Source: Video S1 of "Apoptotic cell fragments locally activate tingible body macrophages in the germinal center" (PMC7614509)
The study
The authors use reporter mice and intravital two-photon microscopy of lymph nodes to study tingible body macrophages (TBMs), the cells that clear dead cells in germinal centers (GCs): their origin and behavior.

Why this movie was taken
To view macrophages in and around a GC after immunization. Inguinal lymph node of a CD169-Tom mouse given SW-HEL B cells and OT-II T cells, 10 days after HEL-OVA immunization. Red: tdTomato, in cells that turned on the Cd169 gene and their progeny. Green: Kaede SW-HEL B cells. Cyan: CFP OT-II T cells. Blue: second harmonic signal (collagen capsule). The movie has lettered parts, opening with (A), a 3D view with the GC outlined (dashed) and the capsule and subcapsular sinus macrophages (SSM) labeled, scale bar 100 µm; (D), a red-only time-series zoom, has a 10 µm bar and a clock. Middle parts were not checked. Stacks were typically taken every 30 s for 30-60 min.

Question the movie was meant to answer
Where are the red cells relative to the GC, what do they look like, and how do they behave over time?

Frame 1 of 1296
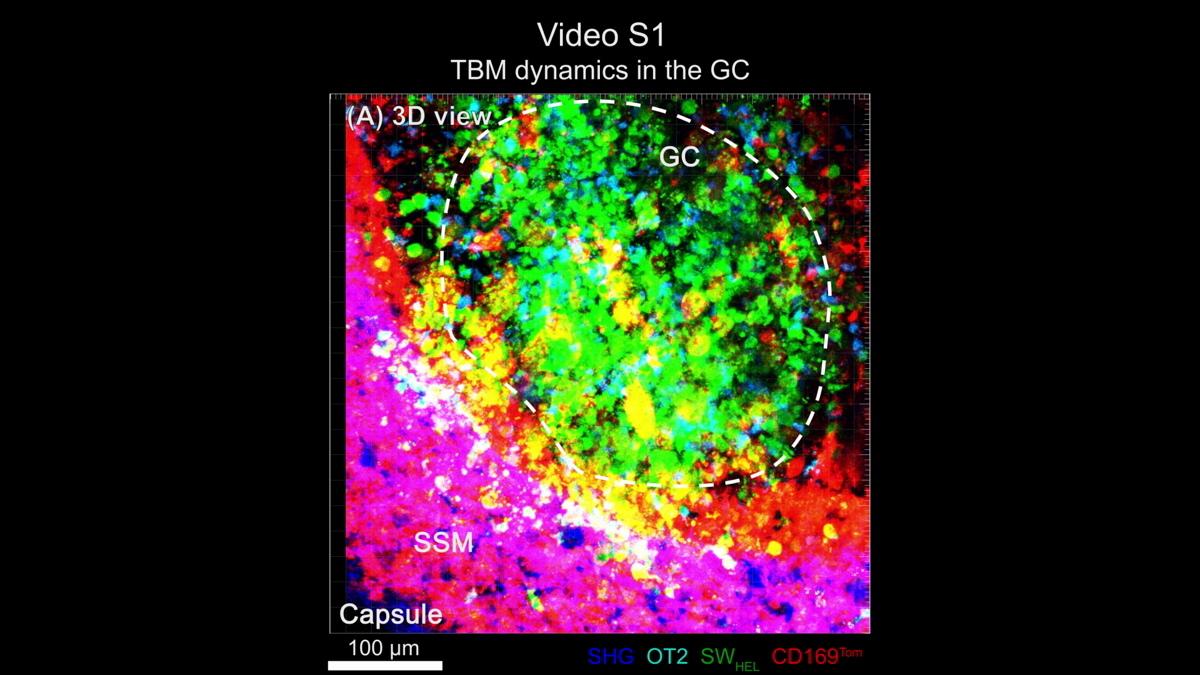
The germinal center (GC) is a site of intense B-cell selection: B cells proliferate, mutate their antibody genes and compete for antigen and T-cell help, and many die by apoptosis. From other work, tingible body macrophages (TBMs) engulf these corpses before they break down and leak self-antigens. The movie asks where such macrophages sit and whether they hunt for dying cells or wait for them.

Ten days after immunization the response is well established. Kaede-labeled SW-HEL B cells pack a GC roughly 350 µm across, with OT-II T cells, presumably including follicular helpers, interspersed among them. Cd169-lineage tdTomato fills a nearly continuous layer beneath the collagen capsule, where subcapsular sinus macrophages filter incoming lymph, and continues along the GC's capsule-facing edge. Inside the GC, tdTomato-positive cells are instead scattered among the B cells, as expected for TBMs. Because the reporter also marks progeny, their label shows a history of Cd169 expression, not necessarily current expression.

Several large bodies in the GC carry both tdTomato and Kaede, which could mean macrophages loaded with B-cell remains, but cells stacked in depth would overlap similarly in this 3D view. A single frame cannot show motility or engulfment.

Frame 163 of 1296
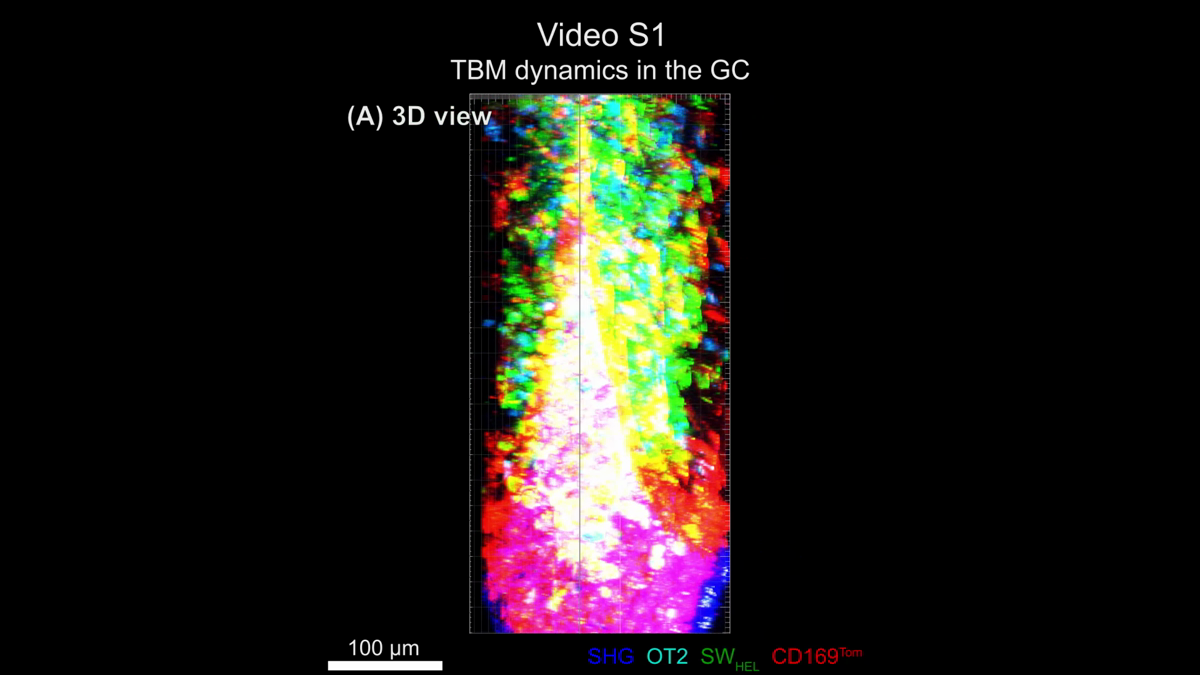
The cells show no behavior yet: the GC held still and then the reconstruction was turned toward its side, so cells shift position because the viewpoint moves. The turn shows that the GC is a thick cluster of Kaede-labeled B cells and OT-II T cells beneath a sloping roof of capsule and Cd169-lineage macrophages. Obliquely, the tdTomato and collagen signals form a wedge over and beside the B cells, fitting a macrophage layer at the lymph-facing surface, where it can sample incoming antigen.

The tdTomato rim I described along the GC's capsule-facing edge may therefore be partly this roof projected over B cells, not a separate band. The largest double-labeled body keeps both signals through the first part of the turn, modestly favoring true association over chance stacking, but signal merging and axial blur prevent confirming engulfed B-cell material. Whether TBMs migrate or stay put remains untested.

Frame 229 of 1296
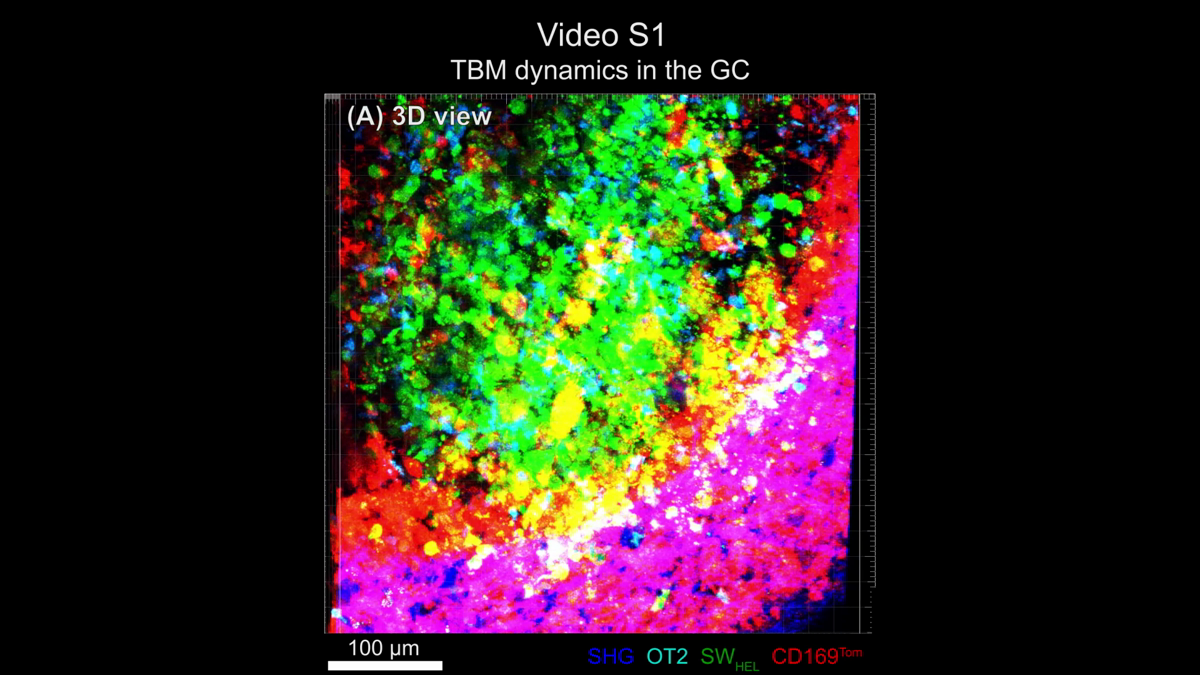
No cell behavior shows yet: the volume passes edge-on and opens again from its deep side, a mirror image of the opening view, and it now reveals the node's layering. Collagen forms the outermost shell, Cd169-lineage macrophages line its inner side, and Kaede-labeled B cells with OT-II T cells lie deeper. The wedge I described earlier is better read as an oblique view of this thin, curved sheet, whose overlap with collagen is probably exaggerated by axial blur. Such an arrangement suits macrophages that catch lymph-borne antigen and, as known from other work, pass it to follicular B cells.

Beneath that sheet, discrete tdTomato-positive bodies sit among the GC B cells, consistent with a separate TBM population. The largest, about 50 µm long, still carries both tdTomato and Kaede when the GC is seen from behind. That alone adds little, because a summed view from the opposite face superimposes the same cells; the intermediate angles are the better test. A macrophage swollen with B-cell remains would fit, but tightly apposed cells or autofluorescent contents remain possible. Neither migration nor engulfment has been shown.

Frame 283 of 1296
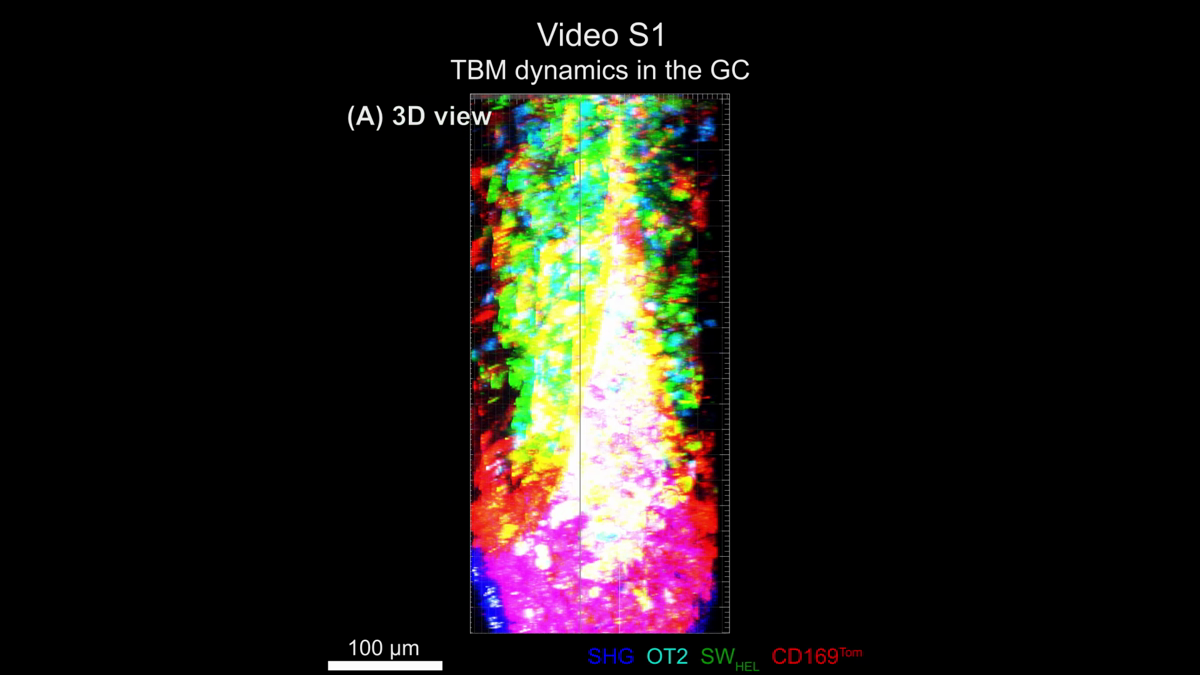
The cells still show no behavior of their own. The fixed volume is being turned toward its side again, and this view shows how closely the GC sits under its macrophage roof. As the turn proceeds, Kaede-labeled B cells and OT-II T cells emerge from behind the capsule and Cd169-lineage sheet, so the lymphocyte cluster extends beneath it. That position probably gives the follicle short access to antigen caught from lymph, although no antigen is labeled here.

The turn also weakens double labeling as evidence of engulfment near the capsule. The zone where tdTomato, Kaede and collagen signals coincide widens greatly as the sheet passes across the B cells, as expected from projection rather than uptake. The largest double-labeled body deeper in the GC keeps both signals through most of the turn, then blurs along the depth axis into its neighbors, so its content remains unresolved. Scattered tdTomato-positive cells also lie deep to the sheet outside the dense B-cell cluster, so depth and lineage label alone do not identify a TBM.

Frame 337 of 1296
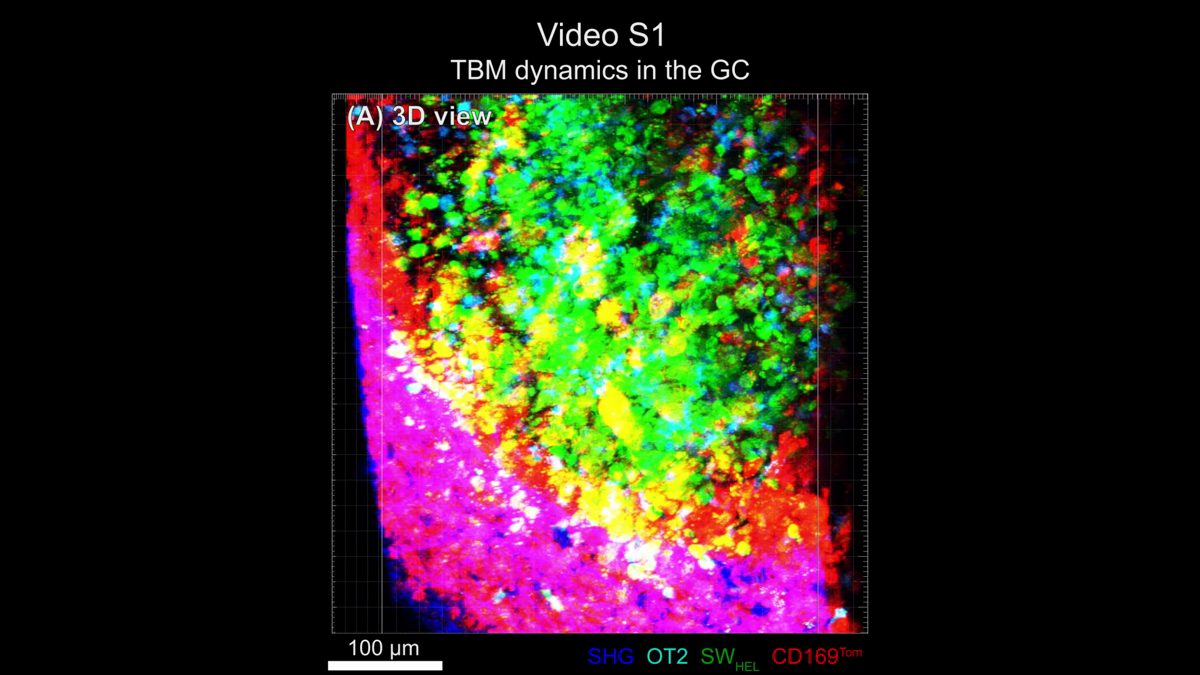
The GC cells still show no motility or uptake; the volume is only being turned through its edge and out to a broad view. In profile, the node's layers separate best: collagen outermost, Cd169-lineage macrophages against its inner face, a band where tdTomato and Kaede mix, then mostly Kaede-labeled B cells and OT-II T cells. Because that mixed band sits inside the collagen-backed sheet, the rim I attributed partly to projection probably also includes macrophages and B cells lying close together at the GC border, though the curved sheet still overlaps them along the line of sight.

Deeper among the B cells, the largest double-labeled body re-emerges as a compact oval with several smaller bodies scattered nearby. Both signals coincide again after a wide change of angle, which favors true association, as in a TBM filled with B-cell remains, but does not show engulfment. Near the capsule, Kaede cells are spread out with dark gaps between them, probably filled by unlabeled host B cells and stroma.

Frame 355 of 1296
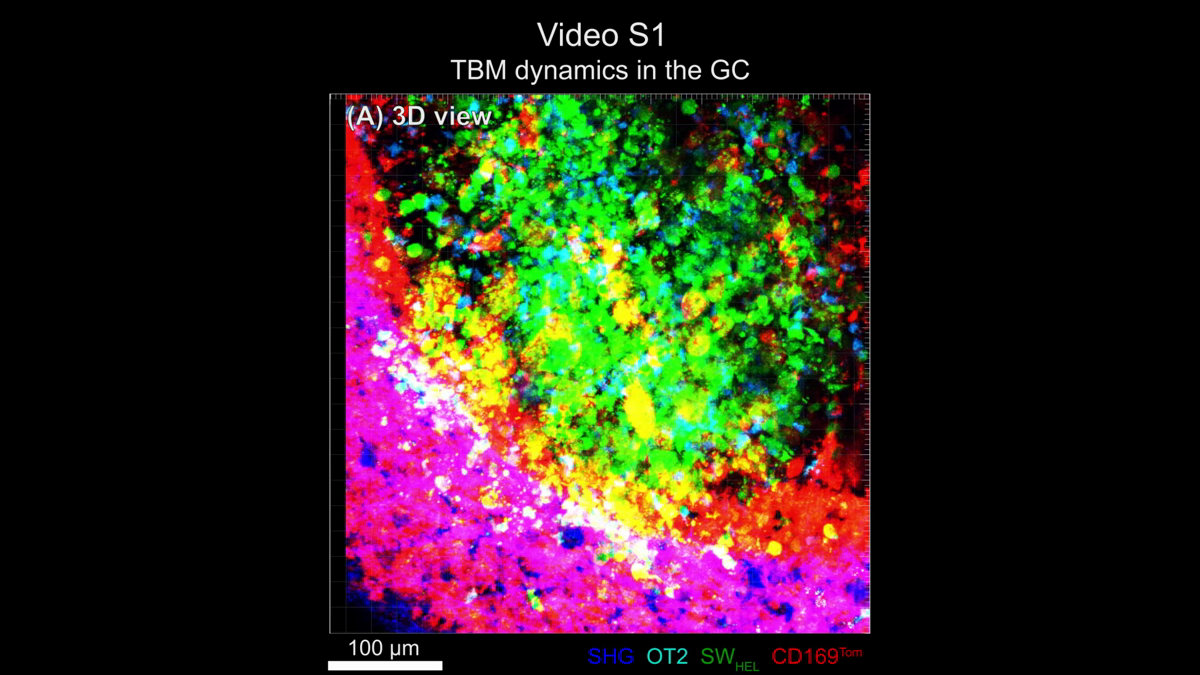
The GC cells still show no behavior of their own, because the volume is only finishing its turn to face-on and neighboring cells shift together. This angle gives the sharpest lateral detail, so cell size becomes useful evidence. Several rounded bodies among the B cells carry both tdTomato and Kaede and measure roughly 20–25 µm, about twice the width of nearby Kaede-labeled B cells, and the largest is again a compact oval nearly 50 µm long. Such sizes fit macrophages, perhaps swollen with B-cell remains, better than single double-labeled lymphocytes. A tight cluster could still look this way, and the largest body is too uniformly bright to reveal separate corpses inside.

These bodies are spaced apart within the GC, whereas Cd169-lineage macrophages form a continuous sheet under the capsule. Spacing like this would probably let each TBM serve its own neighborhood, but whether they stay put needs the time series.

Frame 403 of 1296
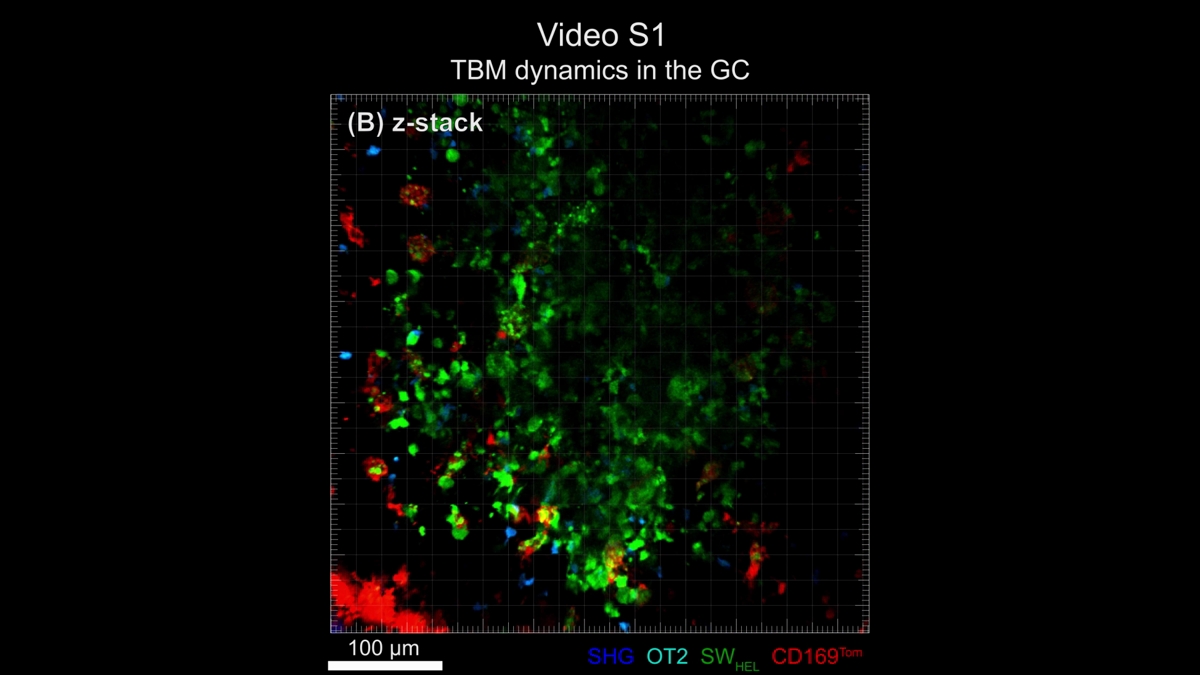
The GC is now seen in a thin optical slice instead of a summed volume, so tdTomato and Kaede can be matched within single cells. The cells have done nothing new; only the view changed. The Cd169-lineage layer shrinks to a corner patch and the broad double-labeled rim breaks into discrete cells, so that rim was largely projection.

Beside the GC, one tdTomato-positive cell about 20 µm wide encloses a Kaede-bright core, the best evidence so far for a macrophage holding B-cell material, although a B cell tucked into its surface could look similar. Two others, 25–30 µm wide, are mottled with dark gaps, perhaps vacuoles containing unlabeled corpses. Such cells lie outside the dense B-cell cluster as well as at its edge, so engulfment may not be confined to the GC. The giant oval is not obvious in this plane. Kaede and tdTomato both fade across the GC, so scattering may hide TBMs there.

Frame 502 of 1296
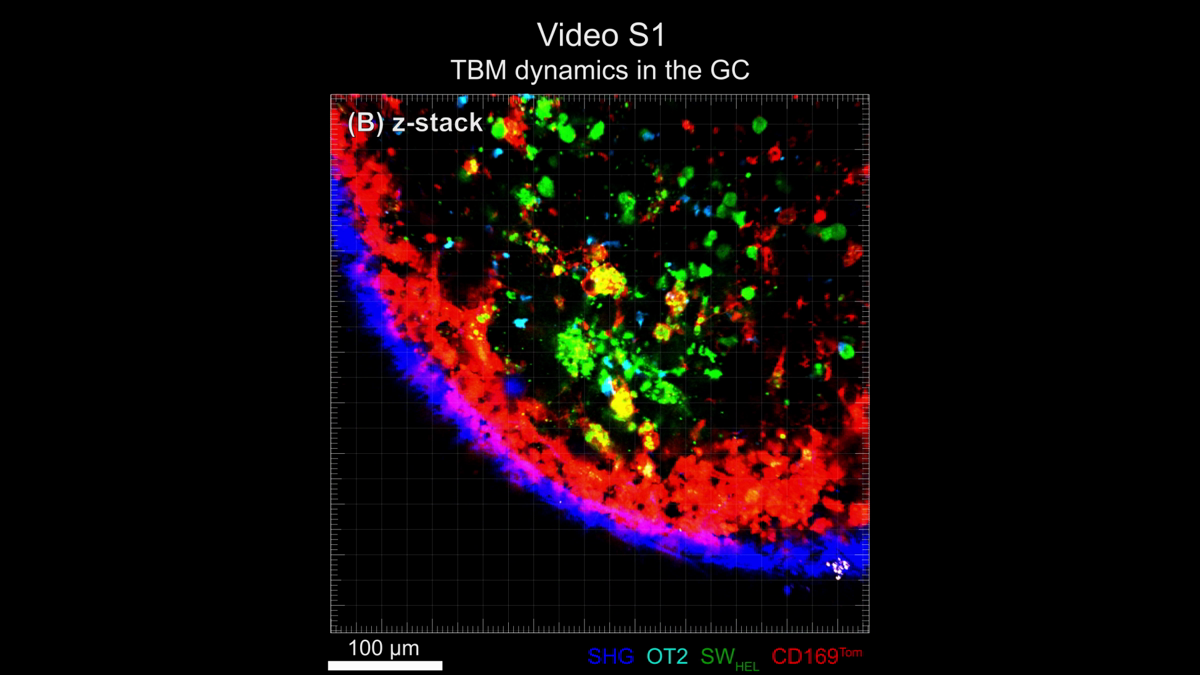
The system is being sampled in space, not time: the optical plane climbs from deep in the GC toward the capsule, so cells appear and vanish as they are crossed. The B-cell mass shrinks to scattered clusters near its top, while the Cd169-lineage layer lengthens into an arc lined outside by collagen. A mostly unlabeled gap, probably host follicle cells, separates them, so much of the mixed rim was projection. Kaede and tdTomato brighten nearer the capsule, supporting scattering as the cause of the deep fade.

Within single planes, double-labeled bodies now recur at successive depths, in and around the GC. The giant oval from the 3D view reappears high in the B-cell mass, about 40 by 25 µm, with tdTomato and Kaede together in plane after plane; overlap between distant depths therefore cannot explain its double label, and a macrophage packed with B-cell material fits best. Another body, about 50 µm wide, is a tdTomato-positive mass filled with Kaede specks, as expected of a macrophage holding many B-cell fragments, though clustered cells remain possible. Subcapsular macrophages show only sparse specks, so heavy loading appears concentrated near the GC, where B cells die. A granular Kaede cluster lacking clear tdTomato could be B cells or debris inside an unlabeled phagocyte.

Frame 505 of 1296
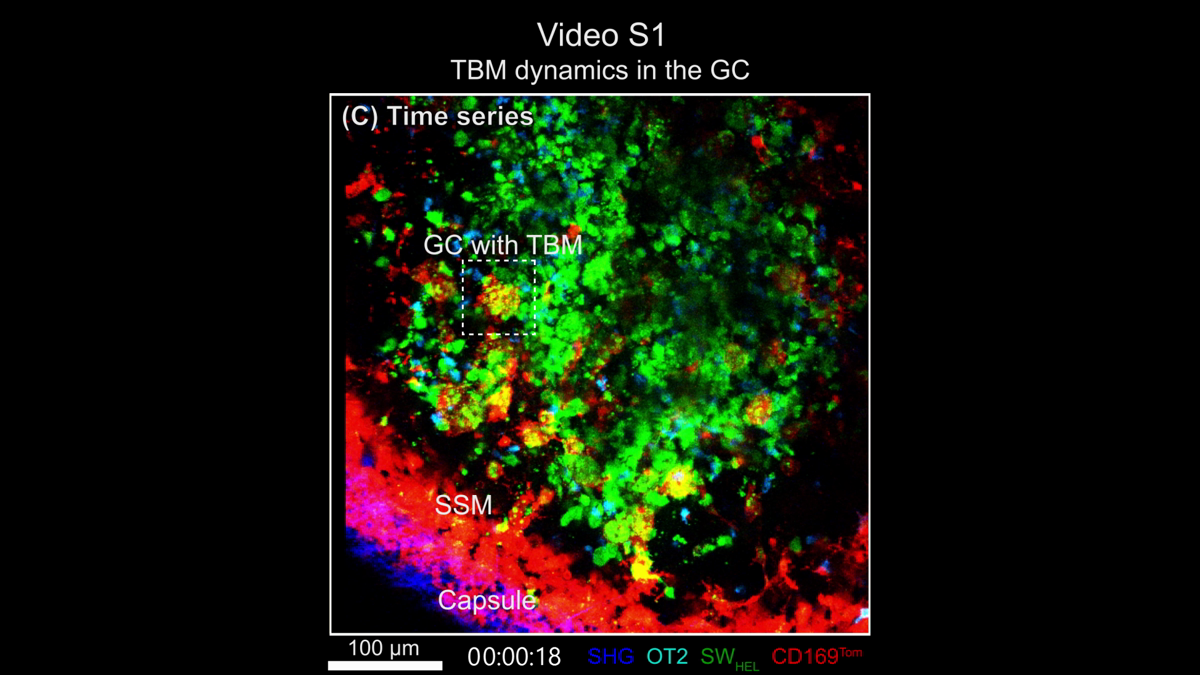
The GC is now being followed in real time, and this first moment (clock 00:00:18) sets the baseline for asking whether TBMs hunt or wait. The difference from the previous view is a switch of recording, not cell movement.

The authors mark one TBM at the GC's edge: a tdTomato-positive cell about 35 µm across, packed with Kaede-bright granules much smaller than the B cells around it. Many small granules in one large outline fit a macrophage breaking B-cell corpses into fragments better than a clump of intact B cells, though uptake itself is not seen. Similar mottled cells sit roughly 50–100 µm apart, mostly around the dense B-cell mass, so neighboring TBMs could probably share out the dying cells.

A tdTomato-positive strand at the inner face of the subcapsular layer also carries several Kaede specks, so B-cell material may reach macrophages there too. Motility remains untested until cells can be compared over minutes.

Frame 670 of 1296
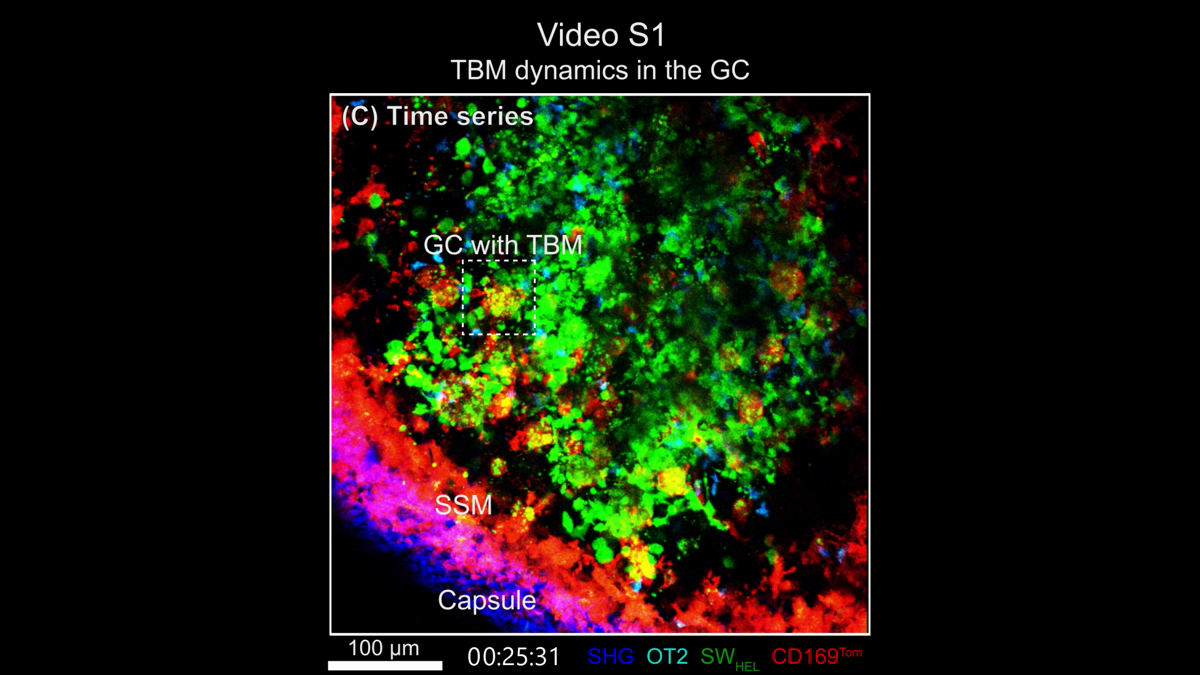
The TBMs stay at their posts while lymphocytes move around them, the first evidence here for waiting rather than hunting. Over 25 minutes, the marked TBM stays within a few micrometers of its starting place and keeps its Kaede-bright granular load, as do other mottled cells around the GC. OT-II T cells have nearly all moved within about 80 seconds, and Kaede-labeled B cells at the GC border rearrange, so a migrating TBM would have been noticed. All cells jump together by about 10 µm near 12–13 minutes and then return, which is tissue movement.

Remaining in place does not mean inactivity. From about 15 minutes the marked TBM pushes a tdTomato-bright finger from its flank, which branches by about 22 minutes and by 25 curls into a loop holding neither Kaede nor CFP; it may be probing empty space or closing around unlabeled material. On the capsule side of the same TBM, a Kaede-bright body about 8 µm across lies free, with no tdTomato around it yet. It is smaller than most B cells nearby and could be a dying B cell or a fragment.

tdTomato drops by about 40% in one step near 11 minutes in every Cd169-lineage cell and recovers by 24, while Kaede and collagen signals hold. tdTomato detection therefore probably changed, rather than depth or expression. Persistent granules fit B-cell remains inside phagosomes, but no digestion is followed.

